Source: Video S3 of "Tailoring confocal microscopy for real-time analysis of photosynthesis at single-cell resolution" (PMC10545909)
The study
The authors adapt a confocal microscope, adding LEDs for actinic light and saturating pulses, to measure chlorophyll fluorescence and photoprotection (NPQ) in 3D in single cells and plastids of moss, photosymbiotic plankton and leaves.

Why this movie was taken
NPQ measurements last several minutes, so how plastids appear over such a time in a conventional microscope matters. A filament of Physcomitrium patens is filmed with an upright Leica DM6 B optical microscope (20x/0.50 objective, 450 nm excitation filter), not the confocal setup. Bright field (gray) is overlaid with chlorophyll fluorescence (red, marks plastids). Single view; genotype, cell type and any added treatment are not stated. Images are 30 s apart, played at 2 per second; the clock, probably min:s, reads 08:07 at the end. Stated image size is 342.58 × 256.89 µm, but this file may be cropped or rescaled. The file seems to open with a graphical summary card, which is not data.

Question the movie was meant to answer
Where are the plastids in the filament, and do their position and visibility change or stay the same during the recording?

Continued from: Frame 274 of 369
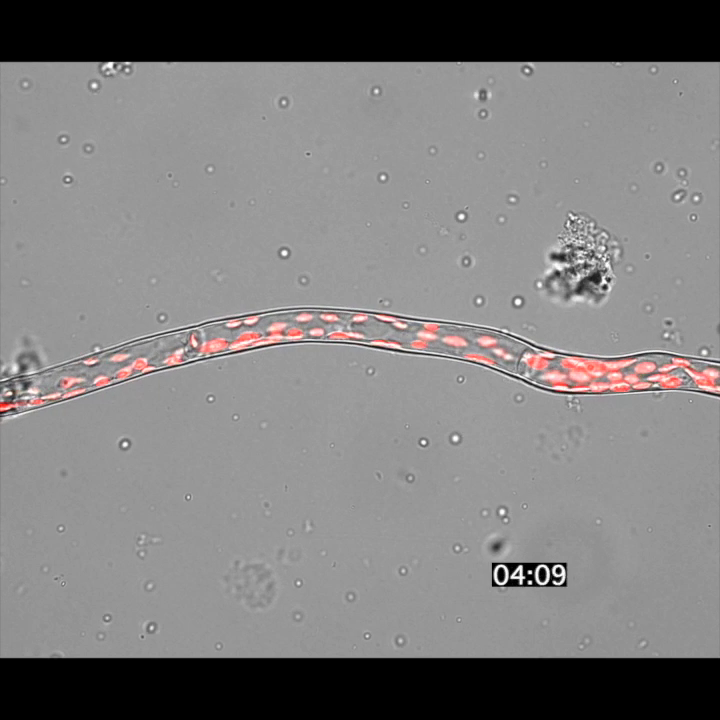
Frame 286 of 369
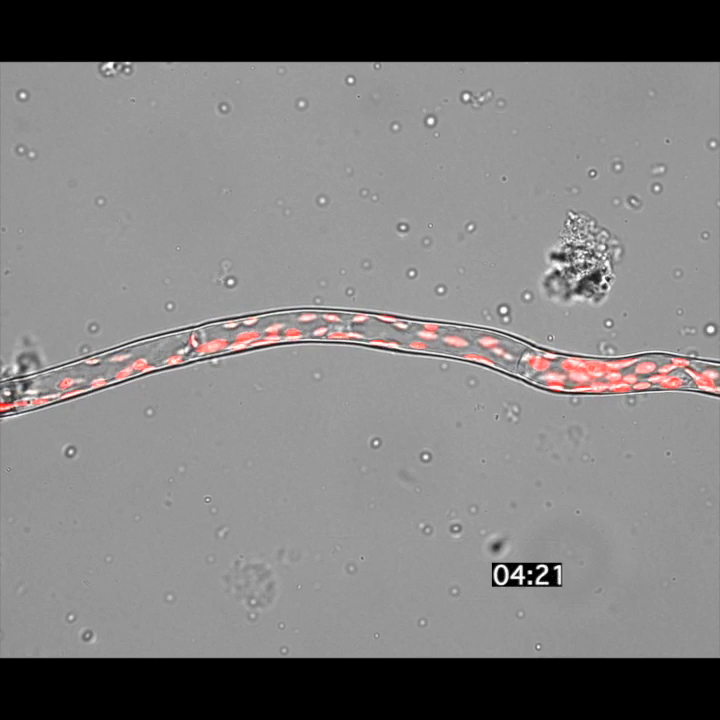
Plastids keep shifting one by one, but the main change is that chlorophyll fluorescence fades in the two less crowded cells. Its visible area falls by about 20% in the sparser cell and 15% in the long cell, while the packed cell is unchanged. The fading plastids, such as the upper ones in both cells, remain clear in bright field and grow brighter there. Selective loss of this kind fits plastids leaving the fluorescence focus better than quenching, which should also dim the packed cell, although a real local loss cannot be excluded.

Midway along the long cell, two upper plastids creep another 1 µm toward the narrowed cross wall, while those nearer the wall barely move. An oval plastid below them shifts about 1.5 µm the same way and turns oblique. They lie beside a strand-like structure in bright field, probably cytoplasm crossing the vacuole and perhaps linked to the nucleus, although neither is labelled. Local remodelling of such a strand could carry and turn nearby plastids without whole-cell streaming.

In the sparser cell, the newly fluorescent mid-width plastid looks compact, and the pair behind it persists only as a pale tail. The packed cell's cluster changes little.

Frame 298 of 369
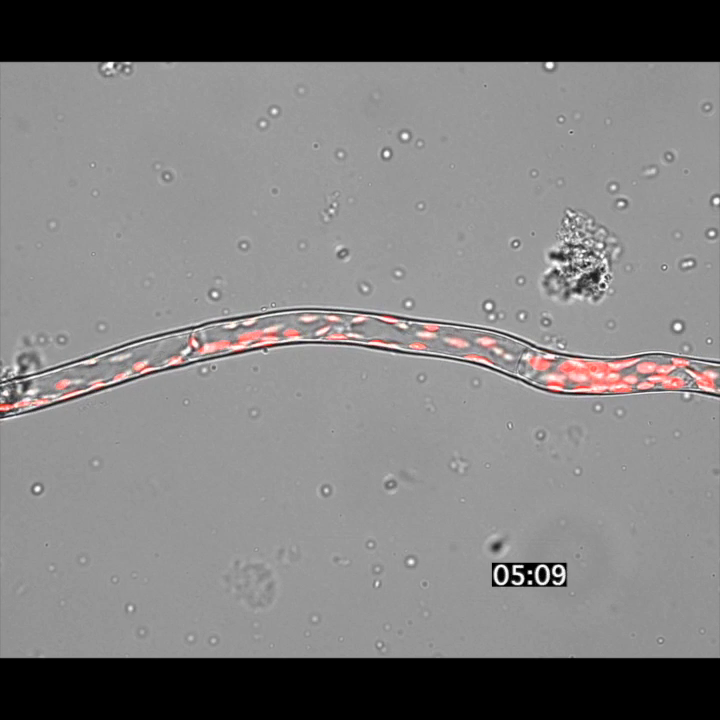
Chlorophyll fluorescence keeps fading in the less crowded cells, by almost 30% of its visible area in the sparser cell and about 17% in the long cell, while the packed cell holds steady. Upper-side plastids of the sparser cell have almost lost their signal, yet their bodies are still plain in bright field. The walls have also become thick, dark lines and the cross walls thin ones, so the focal plane has moved; plastids leaving focus probably explain most of the loss, and quenching or bleaching confined to certain plastids remains possible.

Beside the probable cytoplasmic strand in the long cell, the oblique plastid becomes slimmer and tilts further, as if rolling edge-on, while the two upper plastids that had been creeping along slow to about 0.5 µm or less. That fits local reshaping of the strand turning the plastid against it, although the strand's motion is not resolved. At the long cell's other end, a large oval near the cross wall looks flatter, and the plastid next along closes on a neighbour, so local crowding increases without any bulk flow.

In the packed cell, plastids in the main cluster lose some of their separating gaps, probably by sliding or tilting over one another. No cell gathers its plastids along one wall.

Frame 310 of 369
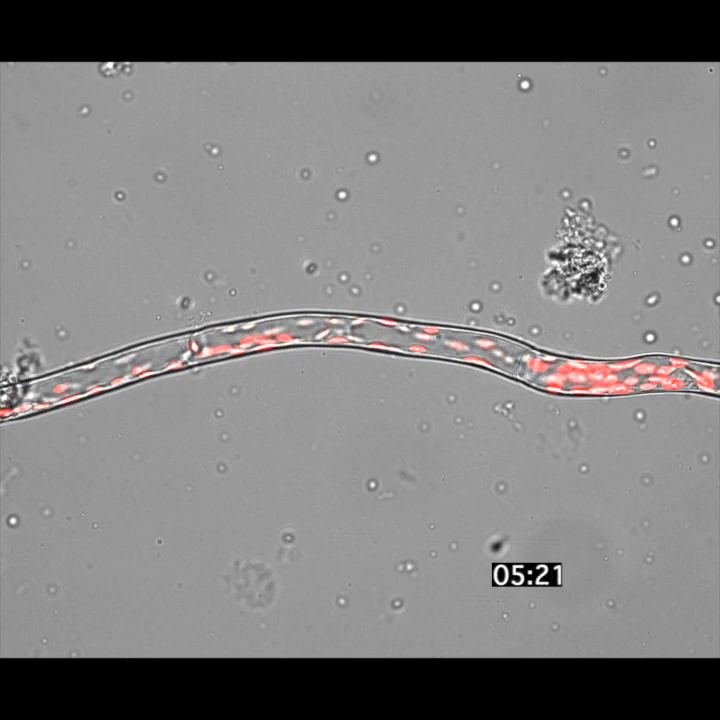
Plastids in the long cell rearrange as neighbours, with one pair separating while another group closes up. Beside the probable cytoplasmic strand, two upper plastids part by about 2.3 µm, each moving a little over 1 µm, one away from the narrowed cross wall and the other toward it. Below them, a plastid that stood apart on the lower side slides roughly 3 µm away from that wall and meets the cluster there. The oblique plastid hardly changes, so its turning has paused. Separate cytoskeletal pulls or uneven reshaping of the strand could produce these local moves; uniform streaming could not.

In the sparser cell, an upper plastid that has lost nearly all its fluorescence slides almost 3 µm toward the long cell; only bright field now reveals it. Visible chlorophyll area falls again, by about 14% there and 20% in the long cell, while the packed cell is unchanged, so focus is still the likeliest cause. The filament itself swings sideways, by about 1.7 µm in the sparser cell and 1.3 µm midway along the long cell, so part of each sideways displacement is not plastid transport, and such drift would also misalign pixel-by-pixel NPQ images. No cell gathers its plastids along one wall.

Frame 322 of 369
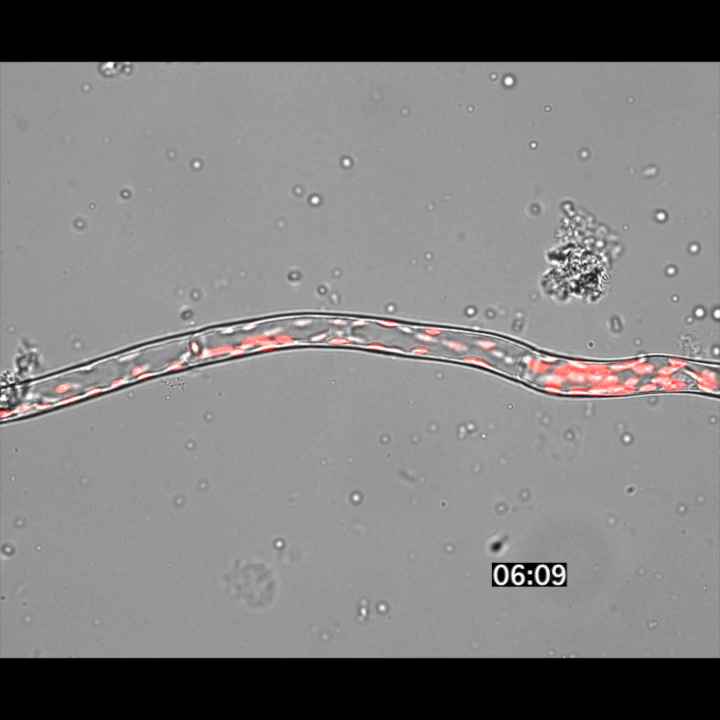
Plastid movement in the long cell is concentrated around the probable cytoplasmic strand. The upper plastid beside it advances about 1.1 µm toward the narrowed cross wall, its upper neighbour retreats 1.4 µm, and the oblique plastid below slips about 2 µm away from that wall and lies flatter. The strand itself looks rearranged into a small branching web in bright field. Its remodelling probably pulls or releases the plastids next to it, although cytoskeletal transport of each plastid could look the same. Farther toward the narrowed wall, a few plastids shift only about 1 µm, and the side-wall plastids there hardly move.

In the packed cell, an oval plastid beyond the main cluster presents a broader face, and its neighbour becomes more distinct, probably through tilting or sliding. In the sparser cell, the pale upper plastid moves another 1–2 µm toward the long cell and closer to the side wall, and one mid-width plastid creeps about 1 µm the same way. The fading slows: visible chlorophyll area drops only about 5% more in the two less crowded cells, and many of their plastids now show in bright field with little or no fluorescence.

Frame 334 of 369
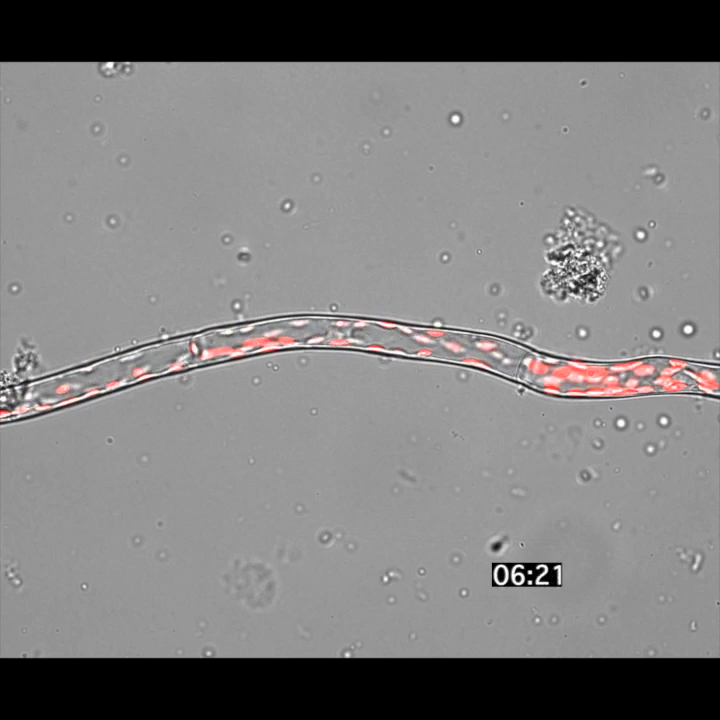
Plastids near the long cell's probable cytoplasmic strand keep resettling while the strand still spans the cell as a branching web, with a branch now reaching toward the formerly oblique plastid. That plastid slips another 1–2 µm away from the narrowed cross wall and toward the lower side, so the strand may be drawing or guiding it, although contact is not resolved. Closer to the narrowed wall, a lower-side oval moves about 2 µm toward that wall and tilts, and an upper neighbour advances about 1 µm, while others nearby stay put, so transport remains local.

In the packed cell, the gap between the central cluster and the lower side-wall row widens. Some plastids have probably slid or tilted apart, and a slight change in focal depth may contribute. In the sparser cell, a lower-side plastid slides about 2 µm away from the long cell. Chlorophyll fluorescence partly returns in the long cell, its visible area growing by about 13%. Recovery within 30 s does not fit bleaching; a small reversal of focus or plastids turning back into view would explain it.

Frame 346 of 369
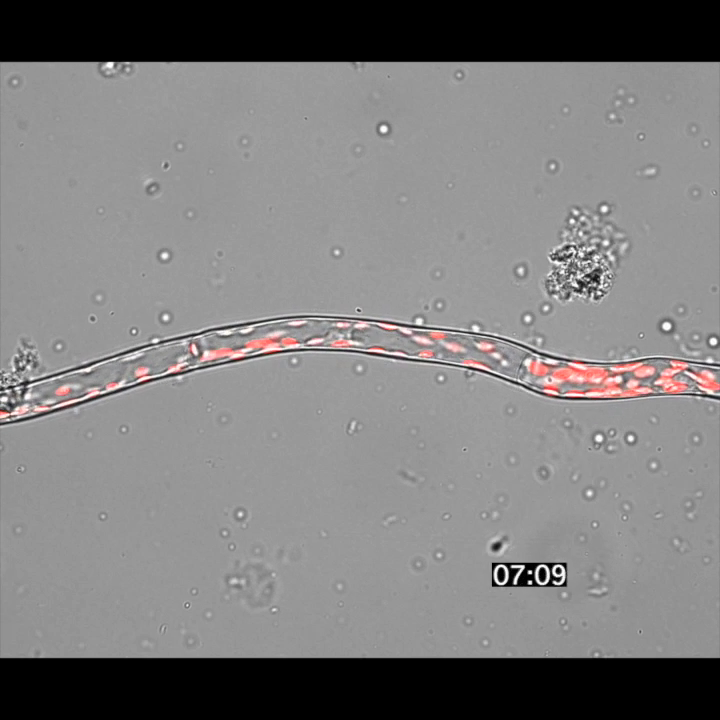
Plastids mostly hold their places over this 30 s step, and the clearest changes are at the packed cell's near end and around the long cell's probable cytoplasmic strand. In the packed cell, the clear space between the central cluster and the lower side-wall row widens near the cross wall, so the gap seen last time has persisted. This makes real sliding or tilting more likely than a brief change in focus.

In the long cell, an upper plastid on one side of the strand shows a longer, brighter profile while retreating about 1 µm from the narrowed cross wall, and those just beyond it shift about 1 µm or less. The formerly oblique plastid nearly stops, and the branching strand still crosses the cell beside it.

The sparser cell has one plastid creeping about 1 µm toward the long cell. About 7.5 minutes after the first image noted, no cell has gathered its plastids along one wall. Visible chlorophyll area recovers a little further in the long cell, by about 8%, but remains well below its early level there and in the sparser cell, while the packed cell has lost little. That uneven pattern fits changing focal depth better than general quenching or bleaching.

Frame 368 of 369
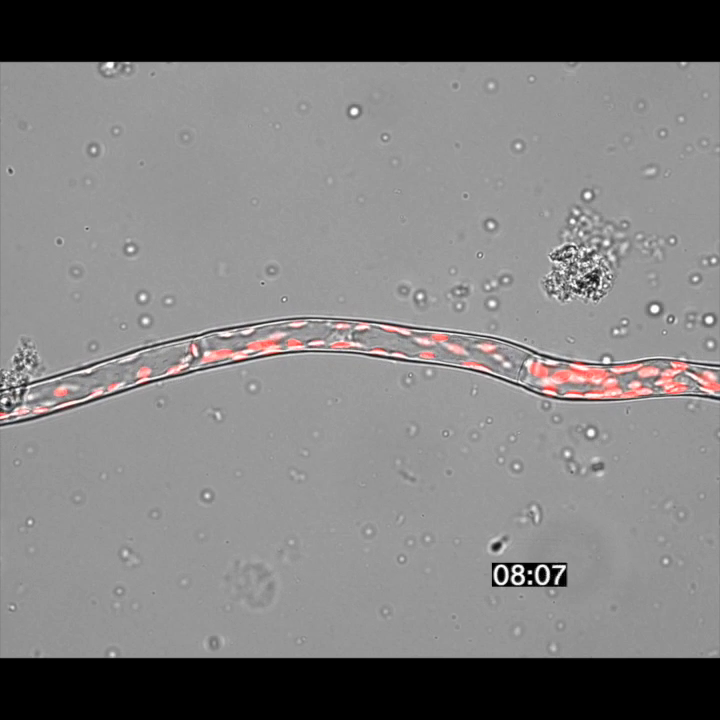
The plastids end as they have behaved throughout, making separate adjustments along the cortex while each cell keeps its overall layout. In the long cell, an oval plastid between the probable cytoplasmic strand and the sparser cell slides about 2 µm toward the narrowed cross wall, leaving a lower-side cluster, while the next plastid barely moves. In the packed cell, an oval beyond the main cluster shifts about 1 µm away from its cross wall, and the gap between the cluster and the lower side-wall row persists. In the sparser cell, one pale upper plastid creeps about 2 µm away from the long cell while lower-side ones edge toward it.

Individual cytoskeletal transport still fits best. About 8 minutes after the first image noted, the plastids show no collective relocation to one wall, so a coordinated blue-light response is not evident. Their visibility has changed, however. Chlorophyll fluorescence covers about a third less area than at its early peak in the long cell and over half less in the sparser cell, with many plastids seen only in bright field, while the packed cell has lost little more than a tenth. Focal drift probably explains most of this, and such changes, like the plastids' small moves and turns, could pass for altered NPQ.

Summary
Moss filament cells hold their plastids in a thin layer of cytoplasm, probably around a large vacuole, where the cytoskeleton can move them. Over about 8 minutes (frames 166–368), plastids in the long cell crept typically 0.4 µm per 30 s, rarely more than 1–2 µm, often opposite to their neighbours. Many kept one direction for several steps, so displacements accumulated: one upper plastid retreated about 7 µm in three minutes, then reversed and later turned back again. Such runs and reversals fit directed transport of single plastids better than jostling. For a while (frames 250–286) upper-side plastids tended toward the narrowed cross wall and lower-side ones away. The cells' overall layout persisted: the packed cell stayed packed and the sparser cells stayed sparse.

Plastid visibility changed more than position. Between frames 274 and 322, the area showing chlorophyll fluorescence fell steeply, ending 50–60% below its early peak in the long and sparser cells, while the packed cell lost little. The long cell then partly recovered. The faded plastids stayed clear in bright field. Plastids that began dark in bright field gained fluorescence as they turned neutral, while others lost it as they turned bright, and the cross walls changed from oval outlines to thin lines. A moving focal plane explains this best. The filament also swung sideways by a few micrometres, one way early and back late.

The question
The movie answers this partly. The plastids lie along the cortex: spaced out in the long and sparser cells, crowded beyond the narrowed cross wall, and a few against cross walls. Their distribution among cells is kept, but individual positions, orientations and overlaps change, as frames 178, 238, 298 and 368 show. Visibility is not constant: the packed cell stays bright, whereas many plastids in the other two cells end with little or no recorded fluorescence. Bright overlay pixels are saturated, so moderate brightness changes there are hidden. One widefield view at 30 s spacing cannot fully separate movement, tilt, focus and fluorescence loss, or show what drives them. There is no light control, and NPQ itself is not measured. Plastid-by-plastid NPQ would need tracking or 3D registration.

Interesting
1. Several plastids travel 5–8 µm along the cell in runs lasting minutes, then reverse, beside neighbours going the other way; this is clear in the long cell. The motor is a guess: P. patens chloroplasts can use both microtubules and actin [PMC4853393]. Tracking with labelled cytoskeleton, and with drugs against each, would separate them.

2. Fluorescence nearly vanishes from some plastids, such as the upper ones in the sparser cell by frame 298, while neighbours stay bright. Focus drift is the likeliest cause, with moderate confidence: in the study's own NPQ recording (Video S1), crowded and sparse filaments dim together, unlike here. Tracking each plastid's whole-volume fluorescence, then dark recovery, in wild type and LHCSR/PSBS mutants would test for a real loss.

3. More plastids look edge-on along the side walls by the end, and the sparser cell's upper plastids do lie closer to the wall. This could be slow avoidance of blue light, but focus contributes; confidence is low. Z-stacks under blue and red light, in wild type and phototropin mutants, would separate these. Why neighbouring cells keep such different plastid loads also remains open.

